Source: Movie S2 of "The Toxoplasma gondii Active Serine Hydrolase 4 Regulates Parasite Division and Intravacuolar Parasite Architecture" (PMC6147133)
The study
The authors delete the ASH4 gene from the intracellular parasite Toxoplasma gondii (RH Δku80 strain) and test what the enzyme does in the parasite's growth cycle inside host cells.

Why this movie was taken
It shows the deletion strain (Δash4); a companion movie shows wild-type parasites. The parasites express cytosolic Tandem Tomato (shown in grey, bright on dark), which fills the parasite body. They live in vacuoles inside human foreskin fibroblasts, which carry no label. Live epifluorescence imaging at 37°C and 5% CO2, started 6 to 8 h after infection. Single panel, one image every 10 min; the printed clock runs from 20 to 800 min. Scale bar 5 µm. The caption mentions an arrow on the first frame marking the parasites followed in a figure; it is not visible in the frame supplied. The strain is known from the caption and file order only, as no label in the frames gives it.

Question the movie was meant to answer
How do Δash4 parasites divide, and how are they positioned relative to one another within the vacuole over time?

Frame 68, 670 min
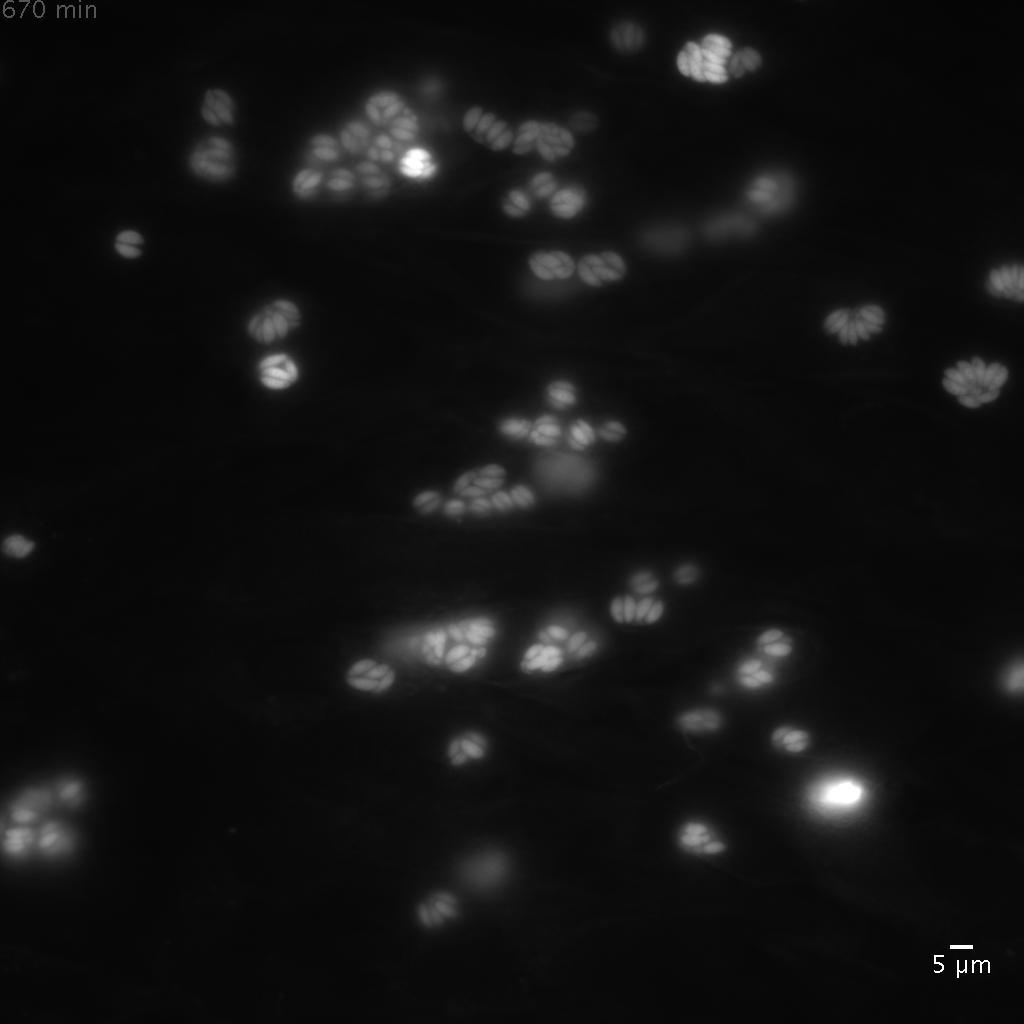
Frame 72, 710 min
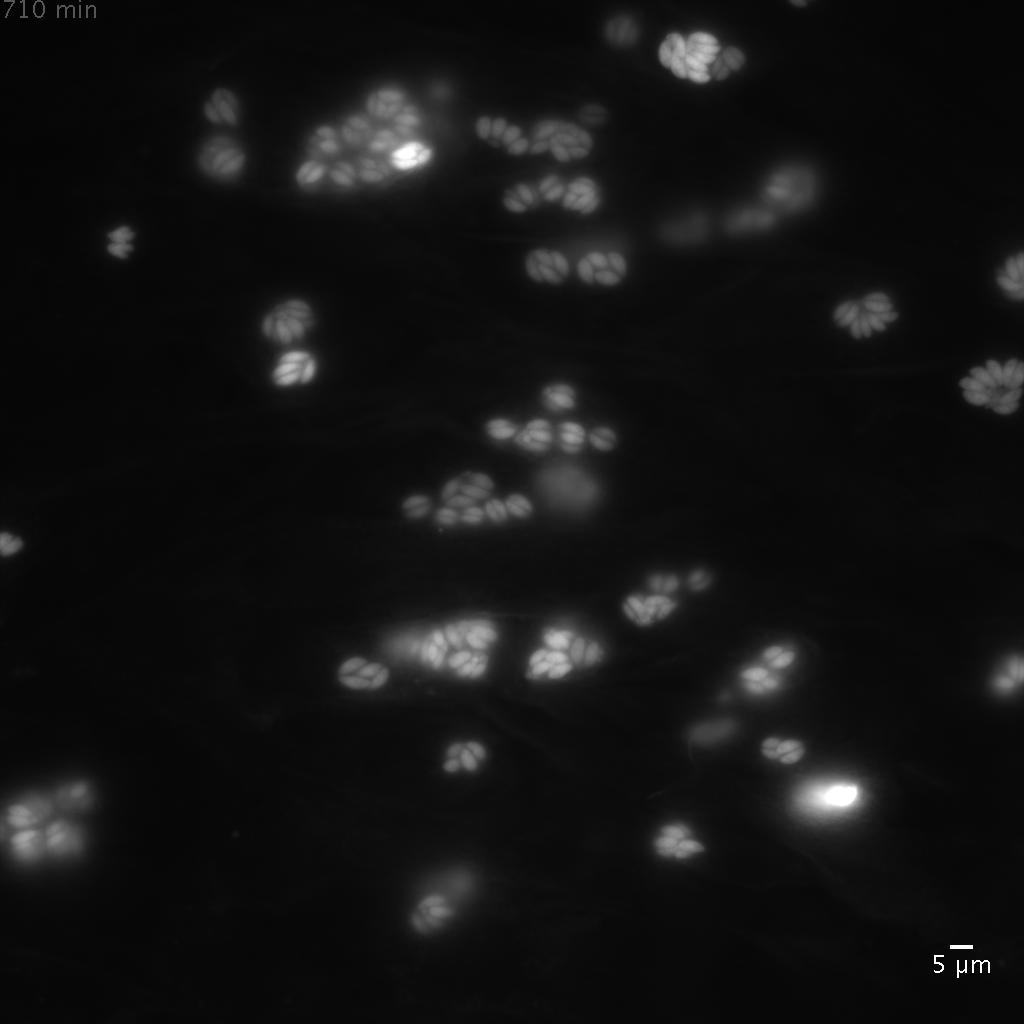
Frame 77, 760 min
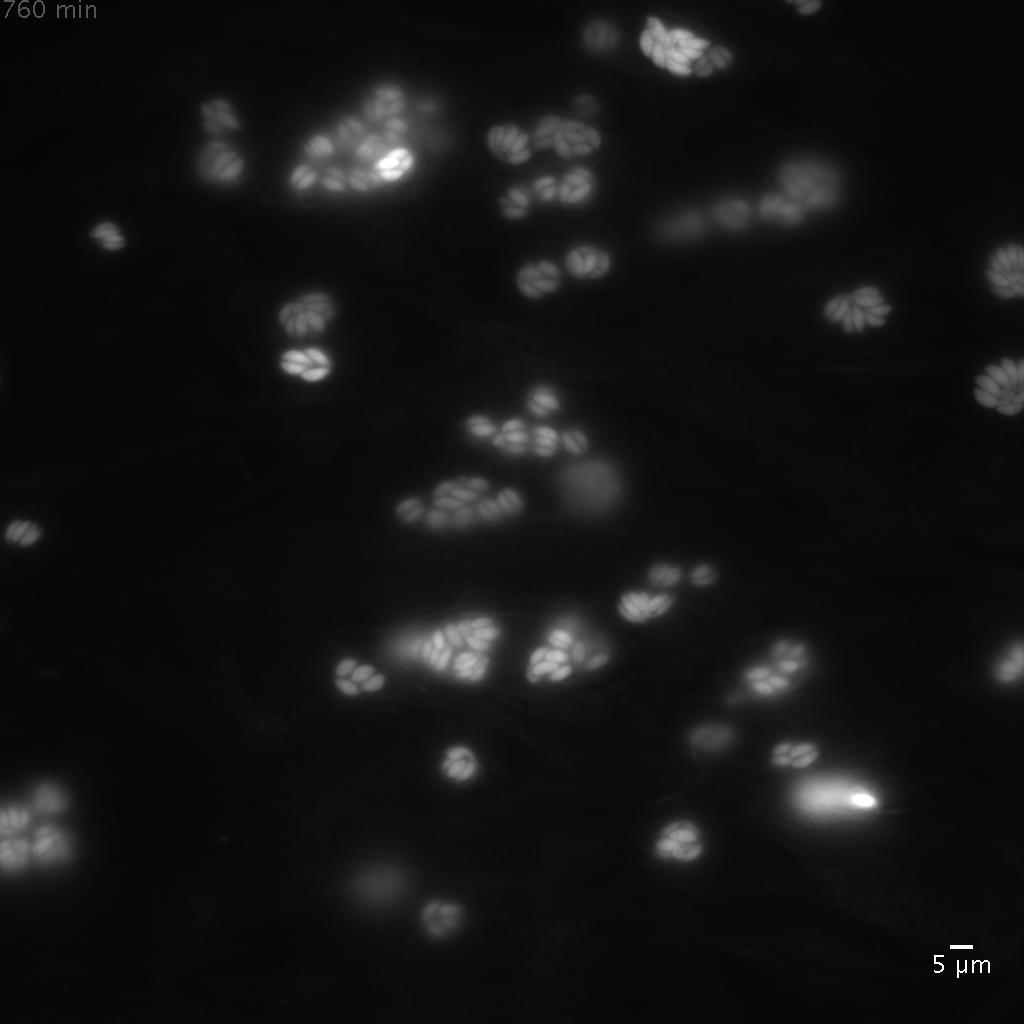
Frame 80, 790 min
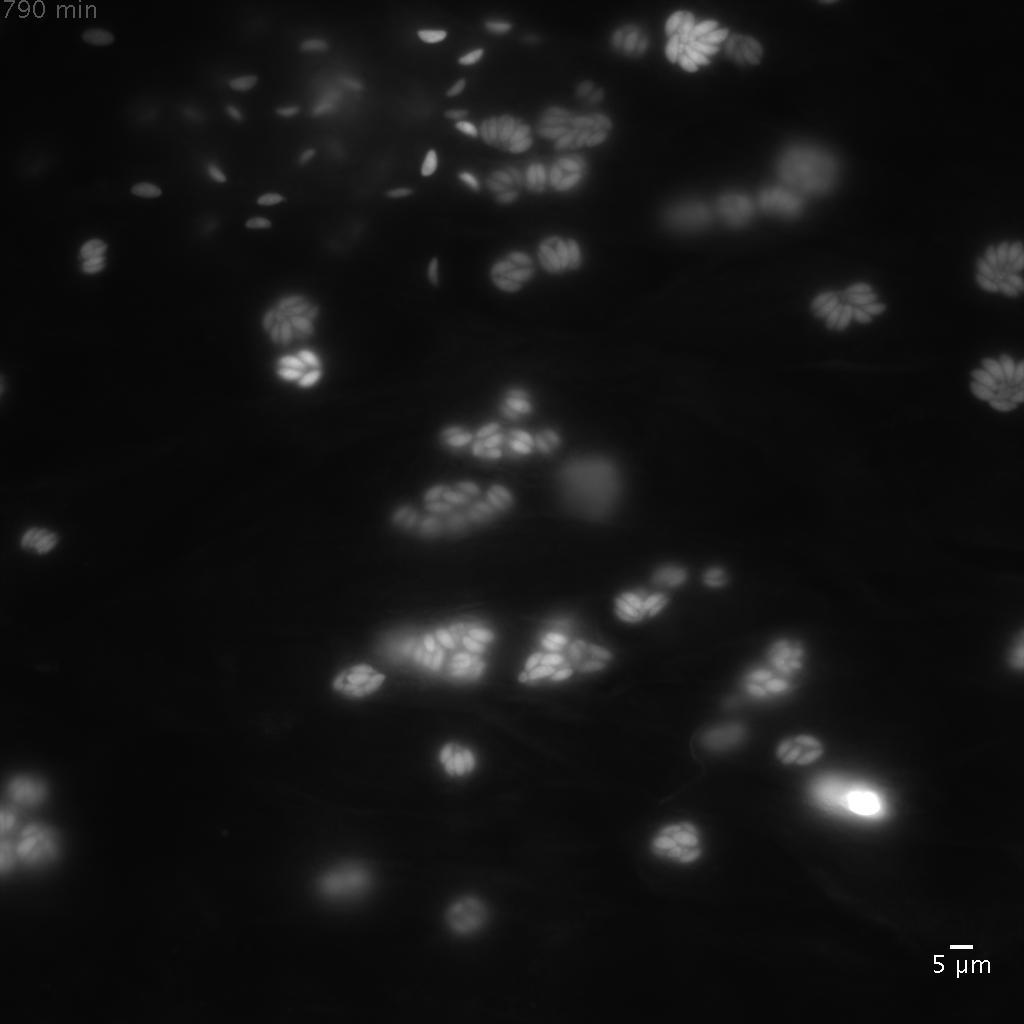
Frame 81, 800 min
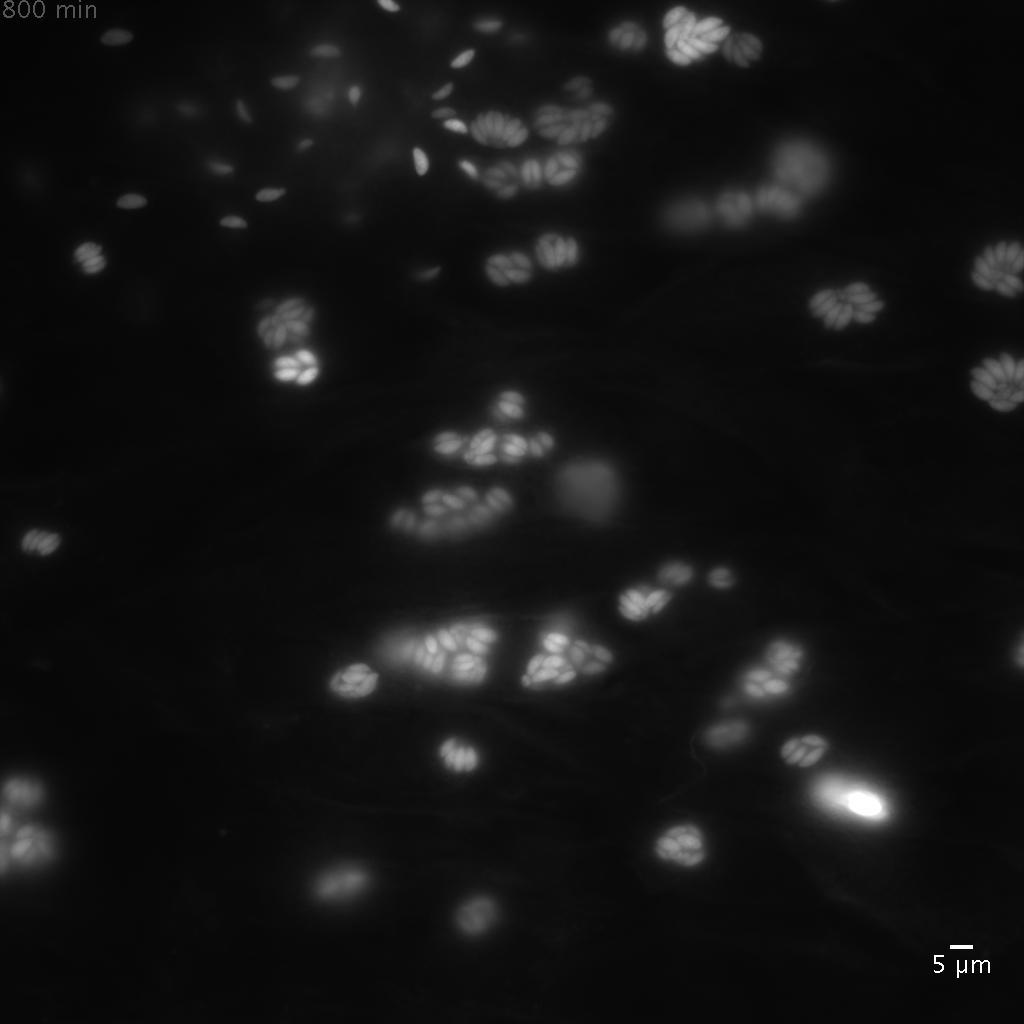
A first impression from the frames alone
Mass egress from a heavily multi-infected area while individual vacuoles are still small. The frames show about a dozen vacuoles, many apparently holding only two to four parasites, replaced by scattered singles within one 10 min interval. Clones elsewhere that already hold about eight cells stay enclosed. From the background, this is about 19-21 h after infection; in other work, natural egress usually follows several more divisions. Inference: release may follow total parasite load or host-cell failure rather than the count or cycle stage inside each vacuole. The notes proposed a shared trigger; the added point is that the most crowded site, not the most advanced clone, leaves first. This is a single event, so the link to load is a hypothesis.

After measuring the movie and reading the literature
Crowded Toxoplasma vacuoles burst out together, early
About a dozen neighbouring Toxoplasma vacuoles, most showing two to four parasites, emptied together within 10 to 20 minutes while other crowded or more developed vacuoles in the same field stayed closed, which is most simply explained by the loss of one shared host cell.

What cannot be tested comes first. The movies have no host-cell label, no ion or membrane signal and one image per 10 min, so the cause of the release and the parasite load of each host cell are not measured.

What is seen is clear. In this Δash4 movie a crowded group of about a dozen vacuoles, most showing two to four parasites in focus, is replaced by scattered crescents between 760 and 770 min. A pair 15-22 µm to the left, with about four and eight cells, starts to empty in the same interval and is gone by the next frame. Single-parasite shapes in that corner rise from 0 to 9, 17 and 23. Signal falls from 1376 to 977 and 755 in the cluster and from 209 to 108 and 76 in the pair, while 6 of 6 comparison groups stay flat. There is no shift, focus or exposure change.

It repeats in 1 of 2 other movies. In Movie S3, also Δash4, a string of about a dozen vacuoles, most with two to six visible cells, empties between frames 79 and 80 beside vacuoles that stay closed. In the wild-type movie none appears in 47 of 81 frames viewed, with no more than one frame skipped in a row. One field does not test the gene. My automatic search for such events failed, as movement gave larger drops.

The simplest explanation, inferred, is that the vacuoles that left shared a host cell. Nearer right-hand neighbours stayed while the farther left pair went, so distance is not the rule. Loss of host potassium on permeabilisation is already known to make parasites leave, and natural egress has parasite and host triggers. A leader vacuole or failing host cell would empty every vacuole regardless of stage; these cannot be separated here.

The added claim, that the most crowded site leaves first, is weakened by the counts. Of crowded groups, 1 of 3 left in this movie and 1 of 2 in Movie S3. One that stayed had equal signal (1370 against 1376) and another about as many vacuoles. By linked area the group that left was not the largest in this movie. Load remains a hypothesis.

The source paper uses these movies for division and measures egress only after induction; Figs 2, 4, 6 and 7 do not show this event. The nearest opened paper is the egress review PMC10221845. A related review places natural egress at five to six divisions, so the early stage is notable, but only two examples are new. A host-membrane label, faster imaging and graded infection in both strains would decide.

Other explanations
Not mutually exclusive.
1. Load threshold per host cell (first reader), about 0.25. For: both groups that left are among the largest in their field; no release from a small group or lone vacuole was noticed. Against: 3 of 5 crowded groups stayed, one with equal signal and one with similar vacuole number; a crowded cell also has more chances to contain a vacuole that starts. Needs load per host cell, which cannot be measured here.
2. One leader vacuole egresses and permeabilises the shared host, about 0.35. For: the known K+ route. Against: no leader can be seen at 10 min sampling.
3. Host-cell failure from light, handling or other stress, about 0.3. For: both events come late, at 770 and about 790 min of imaging. Against: the rest of each field stays enclosed; released parasites are crescent-shaped and scattered.
4. Effect of ASH4 loss, about 0.05: 2 of 2 mutant fields and 0 of 1 wild-type field, no real test.
5. Acquisition artefact, below 0.01.

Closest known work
Nearest opened: PMC10221845 (review, passages). Same: host permeabilisation immediately precedes natural egress and falling K+ triggers it; it argues against a host simply reaching capacity. Differs: no vacuole number per host in the passages read.
PMC6532924 (passages): natural egress is coordinated after about 5-6 division cycles, set by phosphatidic acid; here most vacuoles left at about 1-3 divisions.
PMC7763550 (passages): natural egress has parasite and host triggers; scored at 36 and 50 h; no load analysis in the passages read.
PMC9113570 (passages): vacuole acidification before natural egress, filmed at about 48-52 h.
PMC4223073 (passages): acid overcomes K+ suppression of motility; cites Moudy 2001.
PMC6283583 (passages): egress filmed in 3D.
PMC6147133: source paper, passages and figures.
Bisio 2019 and Moudy 2001 were not opened. That vacuoles sharing a host leave together is, from memory, common knowledge; no opened paper stated it.
Left as new: only two filmed examples of early collective release of small vacuoles.

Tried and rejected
Artefacts (shift, focus, splice, saturation): rejected.
Automatic search for sudden signal loss: failed as a test. The known events rank below ordinary vacuole movement (S2 frames 78-79: 0.63-0.65, below false hits of 0.82), and the wild-type hits displayed were movement. The absence in wild type therefore rests on viewing frames.
Single-cell filter: works in S2, insensitive in S3 (6, 6, 8, 7 at frames 79-82 despite visible release), so it cannot support absence in S1.
Signal falls that are not egress: the S3 top box drops from 2614 to 1528 because vacuoles leave the field; the remaining ones are closed.
Cluster shrinkage before egress: hull 10781 (frame 68) to 8706-9172 (frames 76-77), but earlier values already range 9393-10258; not claimed.
Ranking by linked area: depends on linking distance. In S2 the egress group ranks second by area at short link and third at longer link, against the claim. In S3 the largest linked group, 7108, includes vacuoles that stayed.
Strain comparison: too few events.

